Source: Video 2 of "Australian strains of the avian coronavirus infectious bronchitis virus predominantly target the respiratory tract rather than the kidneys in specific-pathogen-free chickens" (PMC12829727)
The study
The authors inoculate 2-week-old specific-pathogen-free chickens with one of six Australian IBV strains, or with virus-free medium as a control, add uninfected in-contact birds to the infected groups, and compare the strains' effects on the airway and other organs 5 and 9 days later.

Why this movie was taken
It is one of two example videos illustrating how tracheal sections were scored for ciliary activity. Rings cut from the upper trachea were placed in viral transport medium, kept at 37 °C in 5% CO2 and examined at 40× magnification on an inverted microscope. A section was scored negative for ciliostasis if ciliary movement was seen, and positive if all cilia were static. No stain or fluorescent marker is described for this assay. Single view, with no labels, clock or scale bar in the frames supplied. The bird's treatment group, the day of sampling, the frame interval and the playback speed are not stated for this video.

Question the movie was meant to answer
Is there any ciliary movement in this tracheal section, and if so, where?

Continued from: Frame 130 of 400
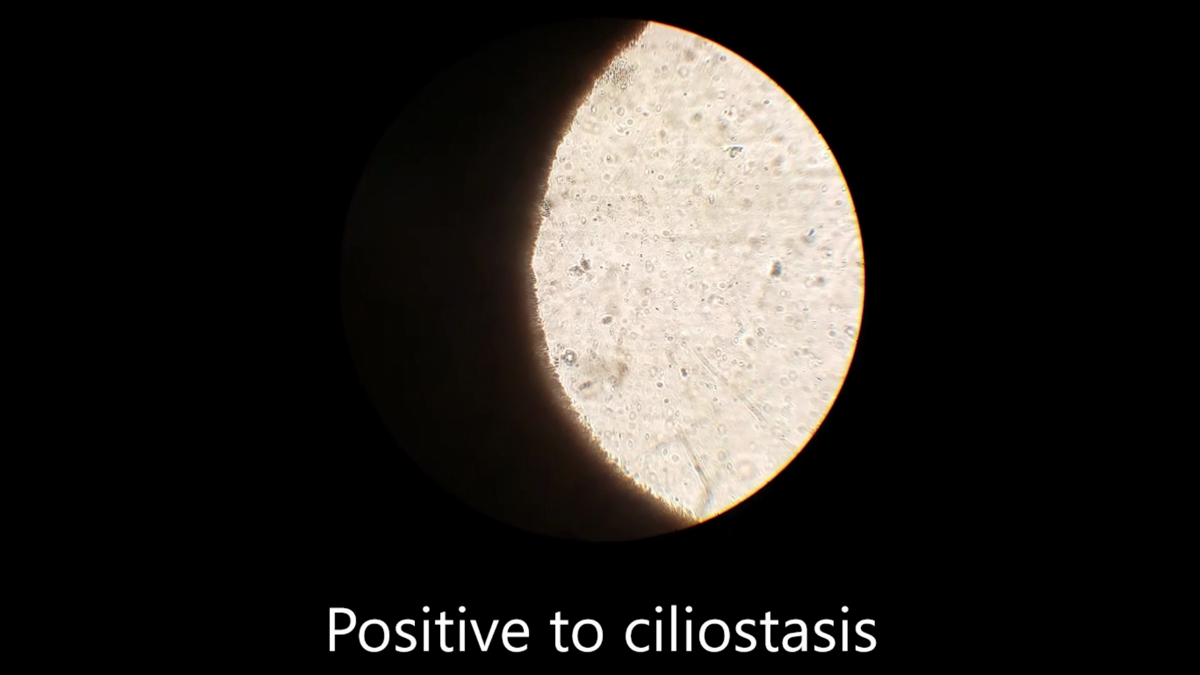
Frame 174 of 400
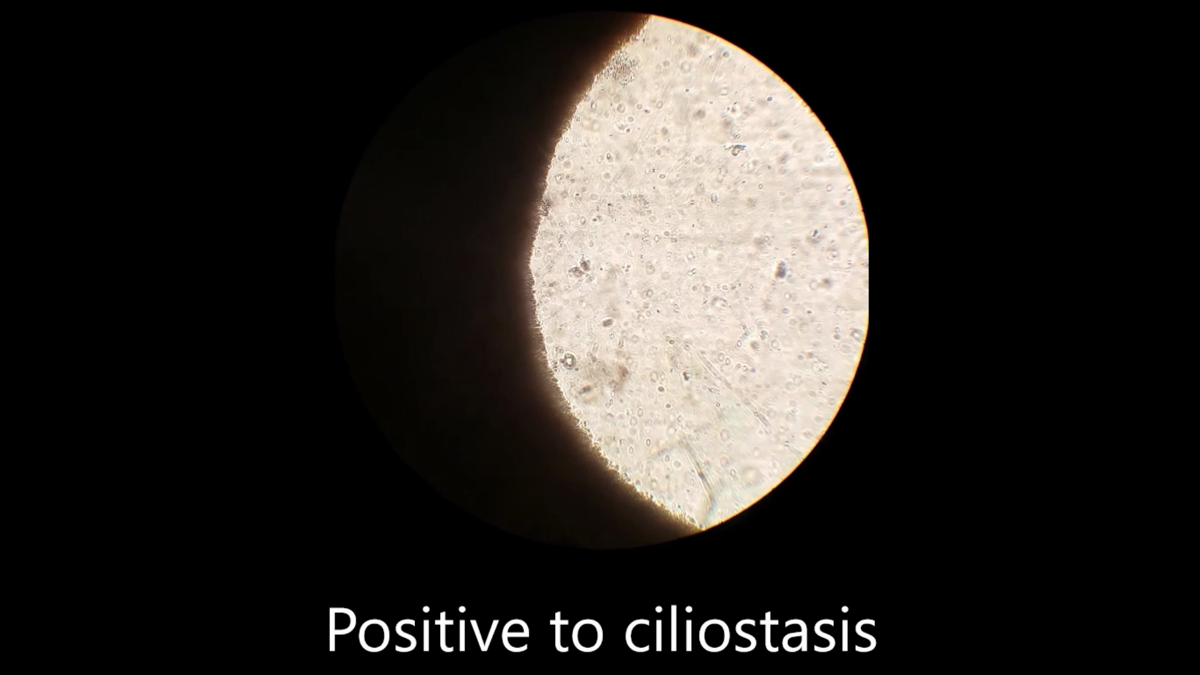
The tracheal epithelium stays without detectable ciliary beating through these forty-four frames. The fringe along the lower wall keeps its tufts and gaps until the end, when it looks crisper and the whole scene enlarges by about 3%; the loose cells and field edge spread outward with it, so this is a change of camera scale or focus and not cilia resuming their stroke.

The sharper view shows many loose bodies as smooth ovals and rings. Some may be red blood cells released by cutting, since chicken red cells are oval and nucleated, though rounded epithelial cells could look similar and no scale is given. Red cells cannot swim, so only flow or settling would move them. Those near the wall keep their places, while a few in mid-lumen continue their slow creep toward the visible wall, passing settled neighbours. Movement that is weakest beside the epithelium does not look cilia-driven, which agrees with the authors' positive score. Blood from cutting would say nothing about infection, and the cause of the ciliostasis remains open.

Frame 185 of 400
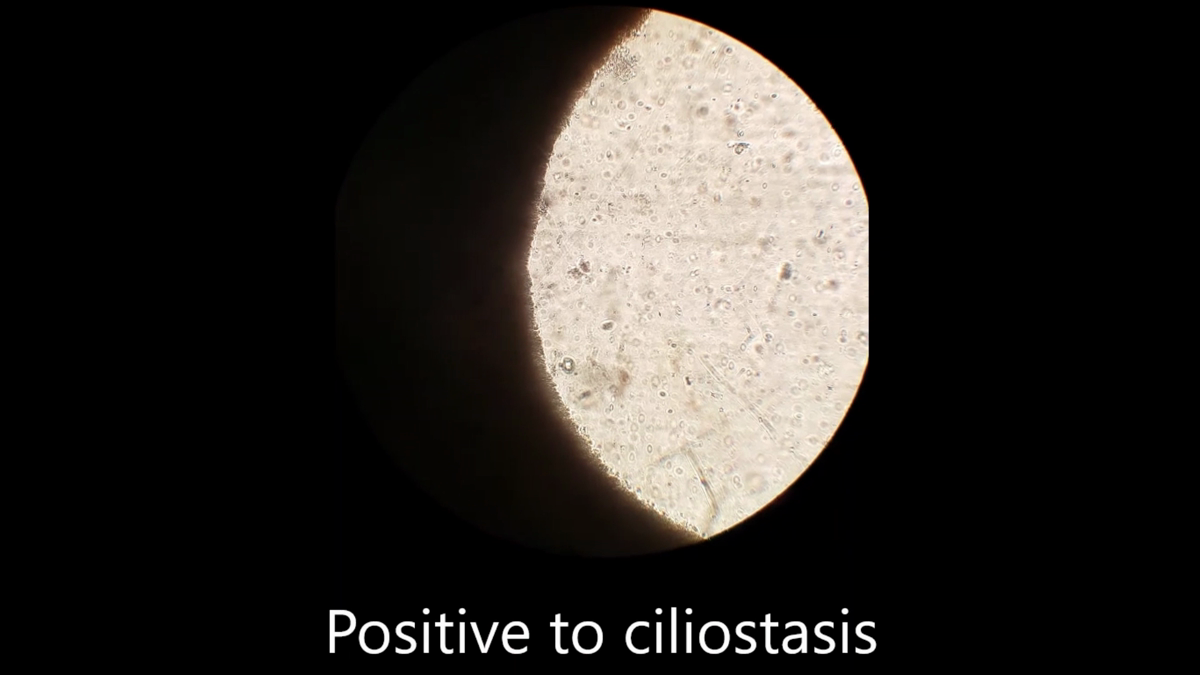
The tracheal epithelium shows no ciliary beating or transport during these eleven frames. The fringe keeps its tufts and gaps as the view continues to enlarge slightly. The loose cells and attached strand spread apart with the field edge, and none slides along the wall as a ciliary current would carry it.

The sharper border bears on what the fringe is. Along the lower wall it looks knobbly, with some bumps approaching the size of the small oval bodies nearby. If those ovals are chicken red cells, roughly 12 micrometres long, airway cilia would be only about half that length, so part of the outline is probably rounded or loosened surface cells, or adherent debris. My earlier reading of it as probable ciliary tufts was therefore too confident: static cilia may remain, but partial loss is equally possible. Either fits the authors' positive score, and neither identifies infection as the cause.

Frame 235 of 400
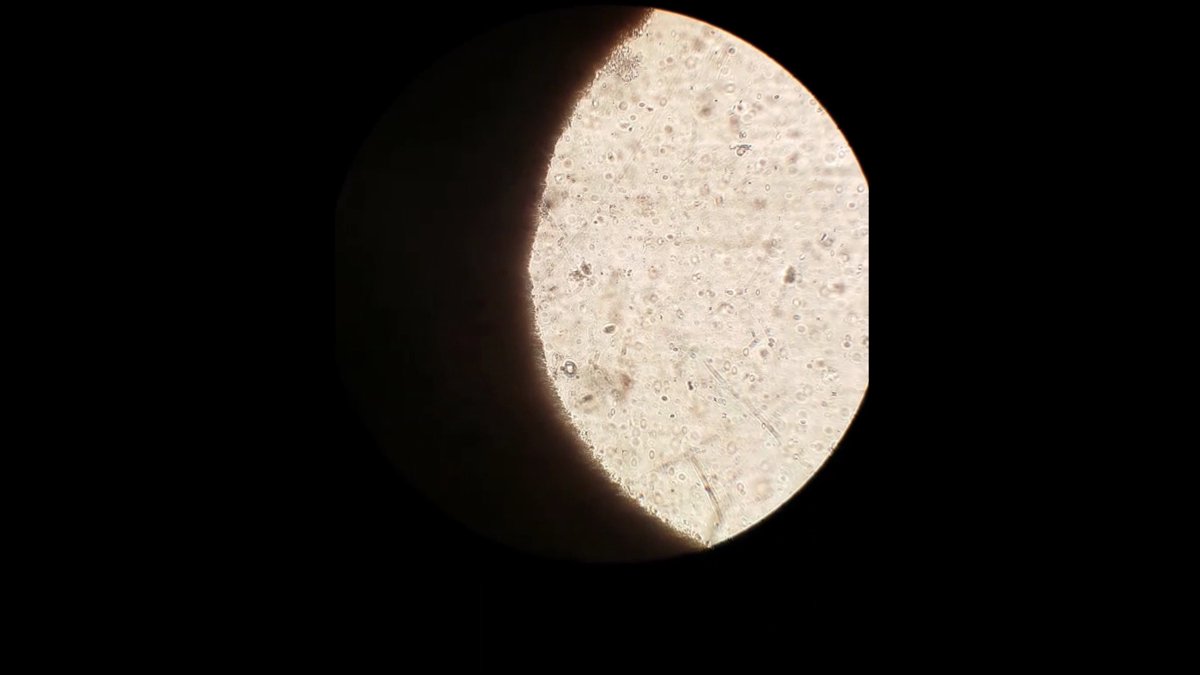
The tracheal epithelium still shows no ciliary beating over these fifty frames. The granular clump against the upper wall, perhaps shed cells held in mucus, stays in place, the fringe keeps its knobbly outline, and the attached strand keeps its bend. The view enlarges slightly more, as a small camera realignment would produce.

Transport along the wall is a weak test in this preparation: airway cilia drive mucus toward the larynx, along the tube's axis, so in a ring lying flat much of that flow should run through the viewing plane. In the authors' companion ring, scored negative, the luminal border visibly flickers, yet most loose cells close beside it shift very little. Flicker of the border is therefore the better test, and none is found here.

Away from the wall, some loose cells keep creeping toward it while others between them stay fixed. The same recognisable bodies persist, with no swirling or replacement beside the epithelium, so this slow drift is probably passive movement of suspended cells. The stillness of the border agrees with the authors' positive score, and its cause remains unknown.

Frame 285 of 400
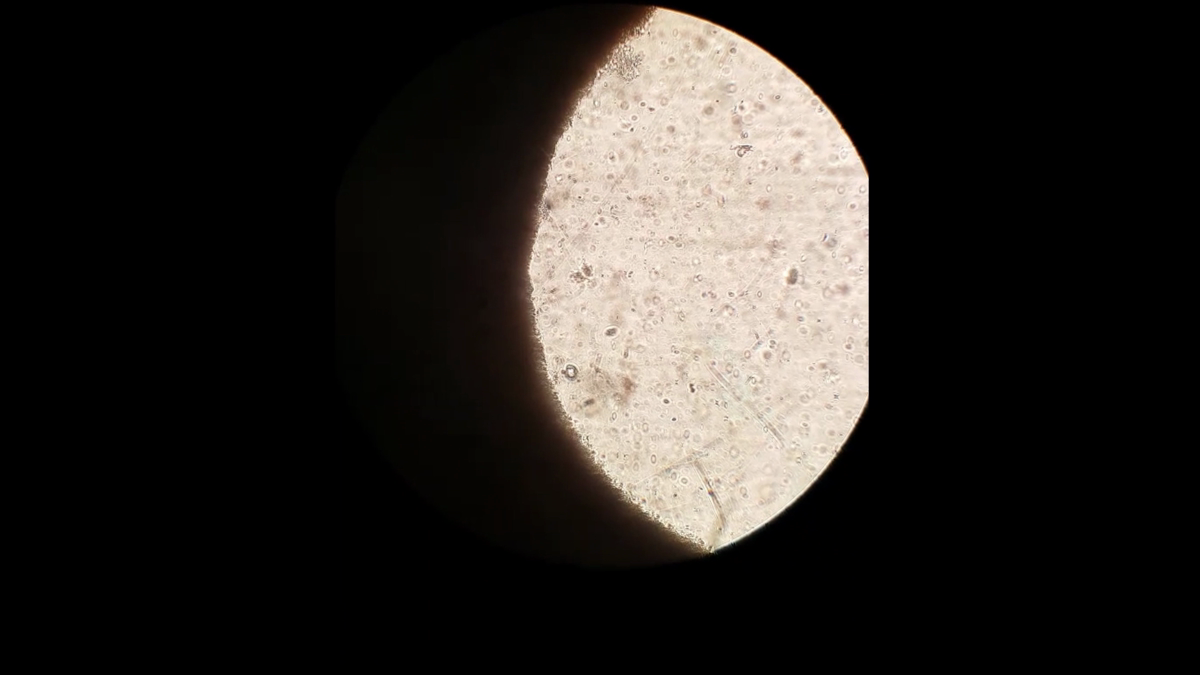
The tracheal epithelium shows no ciliary beating over these fifty frames. The knobbly fringe and the granular clump against the upper wall persist, and most displacement of the loose cells follows the shift and slight enlargement of the whole view, as camera movement would.

The loose bodies offer one further clue. Some are sharp while others stay blurred, so they probably lie at more than one depth, and they do not all behave alike: many are fixed, while a minority in mid-lumen go on creeping toward the visible wall, so distances between neighbours slowly change. The fixed ones have probably settled or stuck; the others must still be suspended in medium that yields, so a single stiff sheet of mucus does not hold everything. Mucus close to the epithelium could still resist weak ciliary strokes. The drift is slow and is not strongest beside the wall, so it does not contradict the authors' positive score.

A fainter strand now appears to continue past the attached strand's upper end, so what I called its bend may be partly two overlapping fibres.

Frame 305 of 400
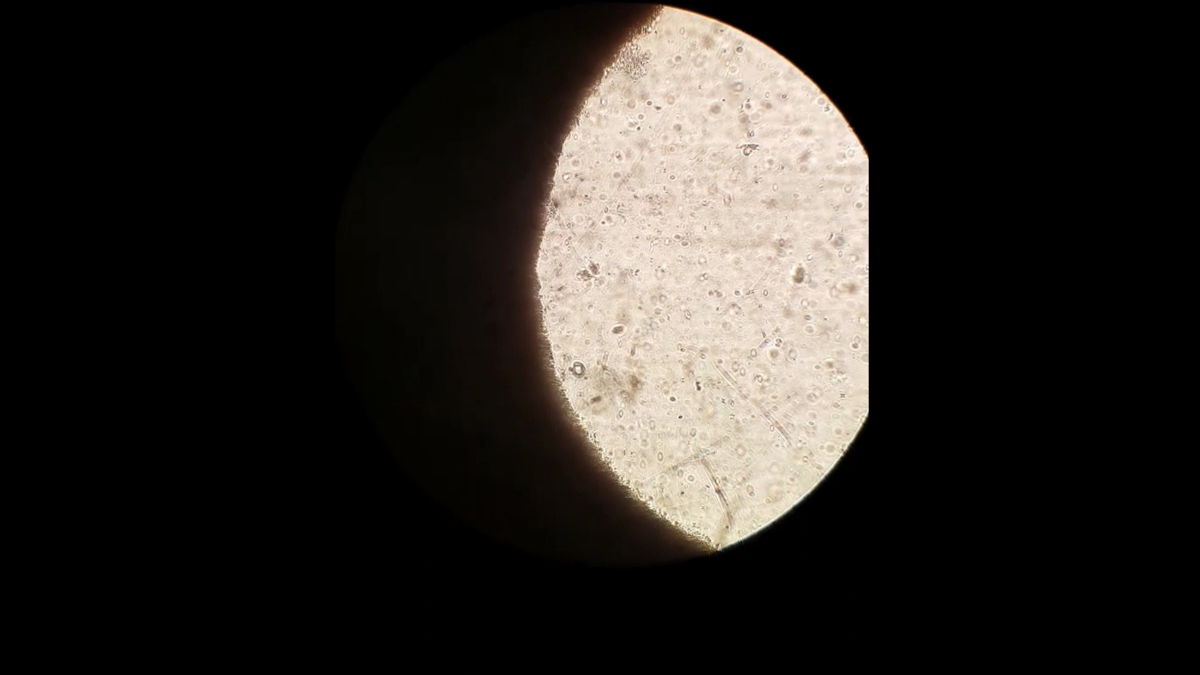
The tracheal epithelium shows no ciliary beating or transport over these twenty frames. Its knobbly fringe keeps the same bumps and gaps, and the granular clump stays against the upper wall. The loose cells, strands and tissue all shift by about the same amount with the field edge, which is camera movement, so no layer of medium next to the wall is moving faster than the rest.

The strands help a little as flow markers. The fainter one now reads more clearly as a separate oblique fibre crossing the attached strand's upper end, so what I earlier called that strand's bend probably included this crossing. The angle between them holds throughout, as expected without local stirring, although strands that are stuck or stiff would also resist a weak current. This agrees with the authors' positive score, but still does not show whether cilia are stalled or lost, or what stopped them.

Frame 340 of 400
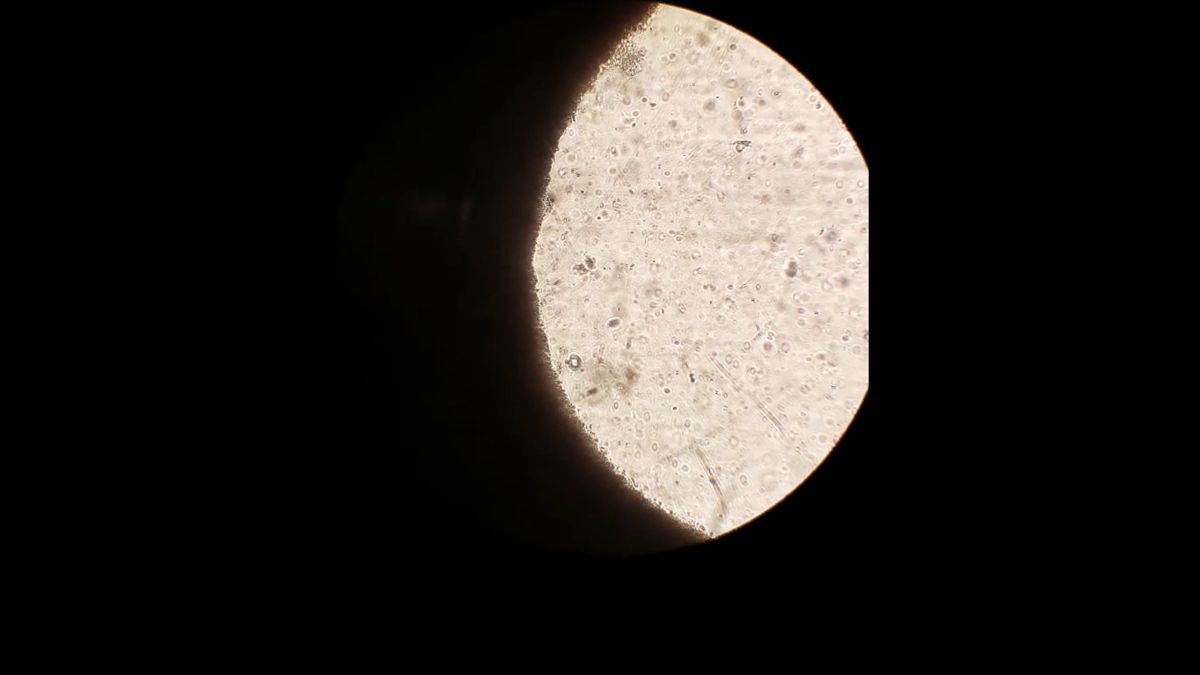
The tracheal epithelium shows no ciliary beating over these thirty-five frames. Its fringe keeps its knobbly outline and the granular clump stays against the upper wall. The loose cells move closer together across the lumen as the view shrinks slightly; beyond that, a minority in mid-lumen still creep slowly toward the visible wall, and none beside the epithelium is carried along it. A faint glow wandering over the opaque tissue is stray light, not moving cilia.

The authors' positive score is strict, since one beating patch anywhere would make the section negative. It therefore implies failure around the whole ring, which widespread infection could cause but so could drying or energy loss in the cut tissue, and only part of the wall is shown here. In another study, ciliostasis was strongest 5 to 9 days after IBV infection, with partial recovery of ciliary activity by day 14 (PMC7341716), and in a second the tracheal mucosa had largely recovered by day 21 (PMC8145137). This ring shows no sign of such recovery along the visible wall, but whether the bird was infected is not stated, so linking the stillness to the virus remains a guess.

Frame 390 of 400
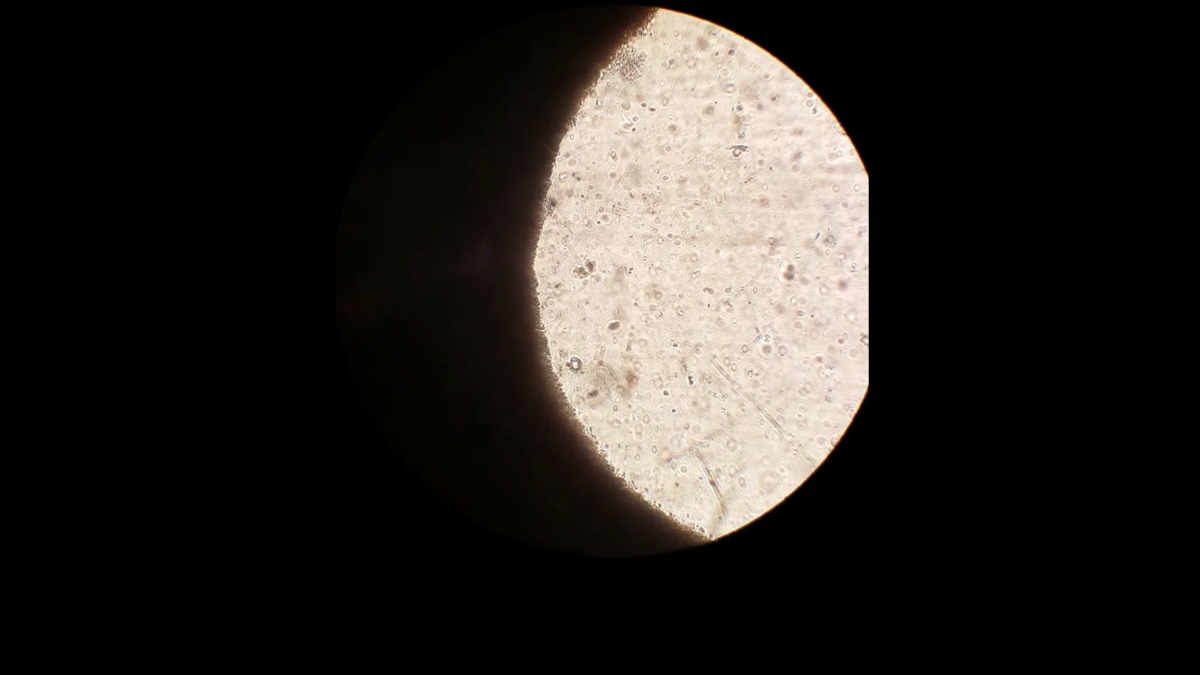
The tracheal epithelium shows no ciliary beating over these fifty frames. The knobbly fringe, the granular clump on the upper wall and the crossed strands keep their arrangement. Some cells darken or change sharpness in place, which fits a small focus change. Others, mostly well away from the wall, continue to creep toward it; the fastest have moved by about half an oval's length over the last two hundred frames, while nearly all the cells beside the wall have stayed put.

That steady, slow drift is unlike the stirring expected from a beating surface, and it is probably passive flow or settling in the dish. The still border remains consistent with the positive score reported earlier, although no caption is visible in these frames.

Beating needs both intact cilia and ATP for dynein, and these frames cannot show which is missing. Supplying ATP after permeabilising the ciliary membranes would show whether the motors still work, and histology of the epithelium would help separate stalled cilia from lost ones.

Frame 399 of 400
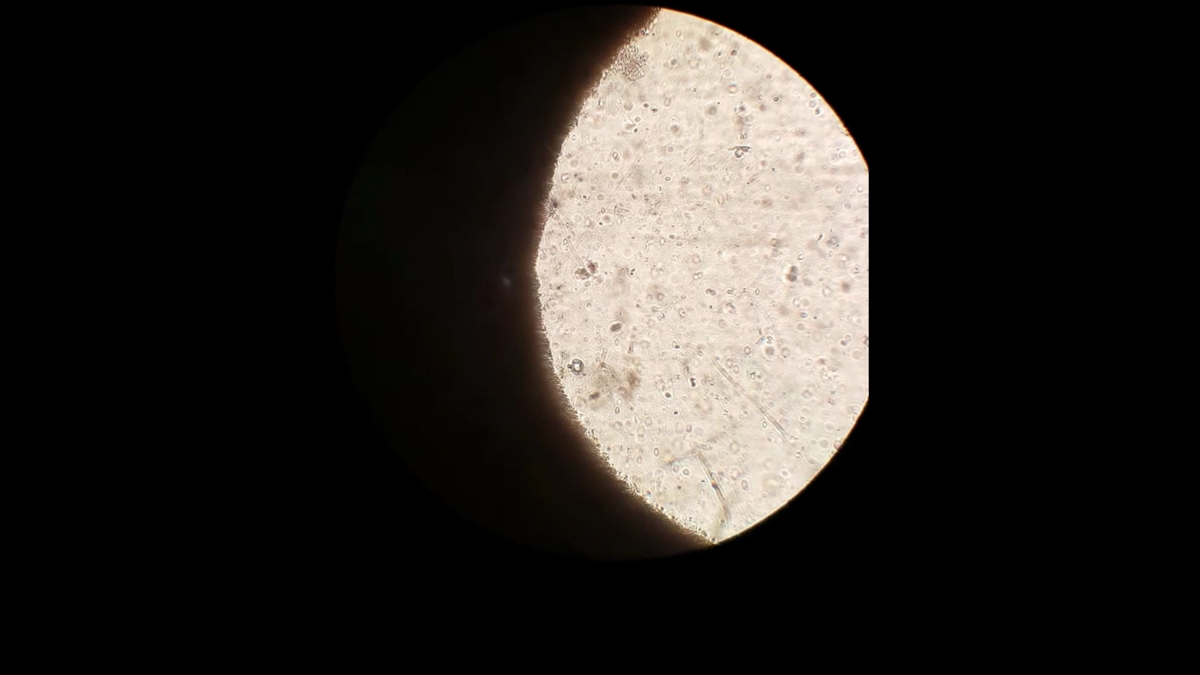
The tracheal epithelium reaches the end of the movie without detectable ciliary beating or transport. Its knobbly fringe keeps the same bumps and gaps over these nine frames, and the loose cells and crossed strands move almost entirely with a slight shift and enlargement of the whole view. The faint patches that come and go over the lumen are stray light, not drifting mucus.

On the movie's question, no stretch of the visible wall shows ciliary movement at any point, which agrees with the authors' positive score. In the companion ring scored negative, the luminal border flickers from frame to frame under the same assay, so beating of that strength would probably have been seen here. The slow creep of some mid-lumen cells toward the wall is weakest beside the epithelium and needs no cilia to explain it.

The rest of the ring is unseen, and strokes too fine to resolve remain possible. The loss of function probably reflects cilia that have stalled, been shed, or both; infection is one possible cause, but the bird's treatment is not stated.

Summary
In a healthy chicken trachea, multiciliated cells use ATP-powered dynein to bend their cilia in coordinated waves, carrying mucus and trapped particles toward the larynx. In this ring, the visible epithelium shows no such work from frame 1 to frame 399; real times are unknown. Its ragged fringe keeps the same bumps and gaps, both across single-frame steps (22–23, 37–38, 61–62, 129–130) and over longer intervals. The cells beside the wall, the granular clump and the strands stay put. Away from the wall, a minority of loose cells creep steadily toward it past fixed neighbours, the fastest by about half an oval's length over frames 192–399. This movement is weakest beside the epithelium, so it is probably passive. The enlargement and sharper view from about frame 174 come from the camera. The authors' caption, shown in frames 54–189, scores the section positive for ciliostasis. The epithelium has probably lost mucus-clearing function here, through stalled cilia, lost cilia or both. Infection, cutting, drying or energy failure could be responsible, and the bird's treatment is not stated.

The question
No ciliary movement is detectable anywhere along the visible wall, so there is no active patch to locate. The best evidence is the border itself: it repeats its pattern from frame to frame about as faithfully as motionless cells do. In the authors' companion ring, scored negative, the luminal border flickers visibly. Lack of transport is weaker evidence, because even beside that beating border most loose cells barely shift, probably since they have settled or much of the flow runs along the tube's axis. The authors' score agrees, but it is their judgement and not independent evidence from the frames. The rest of the ring is unseen, and fine strokes could be hidden against the thick tissue. High-speed imaging around the whole ring, with added beads, would settle it.

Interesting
1. The luminal border is ragged and knobbly, clearest in frames 185–399, whereas the beating border of the companion ring is smoother and scalloped. Static cilia may remain among rounded or loosening surface cells, so function could fail before the surface is fully stripped. Confidence is low, because mucus, cut tissue or a different focus could look similar, and there is only one ring of each kind. Scanning electron microscopy and acetylated-tubulin staining of the same rings would test it.

2. Some mid-lumen cells drift slowly and steadily toward the visible wall while others between them stay fixed (frames 1–161 and 192–399). The drifting cells are probably still suspended and carried by convection or settling, and the fixed ones settled or stuck, so no single stiff mucus layer holds them all. Confidence is high for the drift and low for its cause; weak flow from an unseen part of the ring is not excluded. Tracking microbeads at known depths, with and without a tissue ring in the dish, would test this.

3. Many loose bodies are smooth ovals, and a granular clump adheres to the upper wall. The ovals may be nucleated red cells released by cutting: chicken red cells are ovals about 12 by 7 micrometres (PMC13605853), and the clearest bodies have a similar or slightly rounder shape. At that size, however, the curve of the wall would imply a lumen only about 0.7 mm wide, which seems narrow for a bird of this age unless the ring is bent. Confidence is low to moderate for red cells and low for the clump as shed epithelium in mucus. A scale bar, with Giemsa, cytokeratin and IBV-antigen staining compared with control rings, would separate bleeding from infection-related shedding.

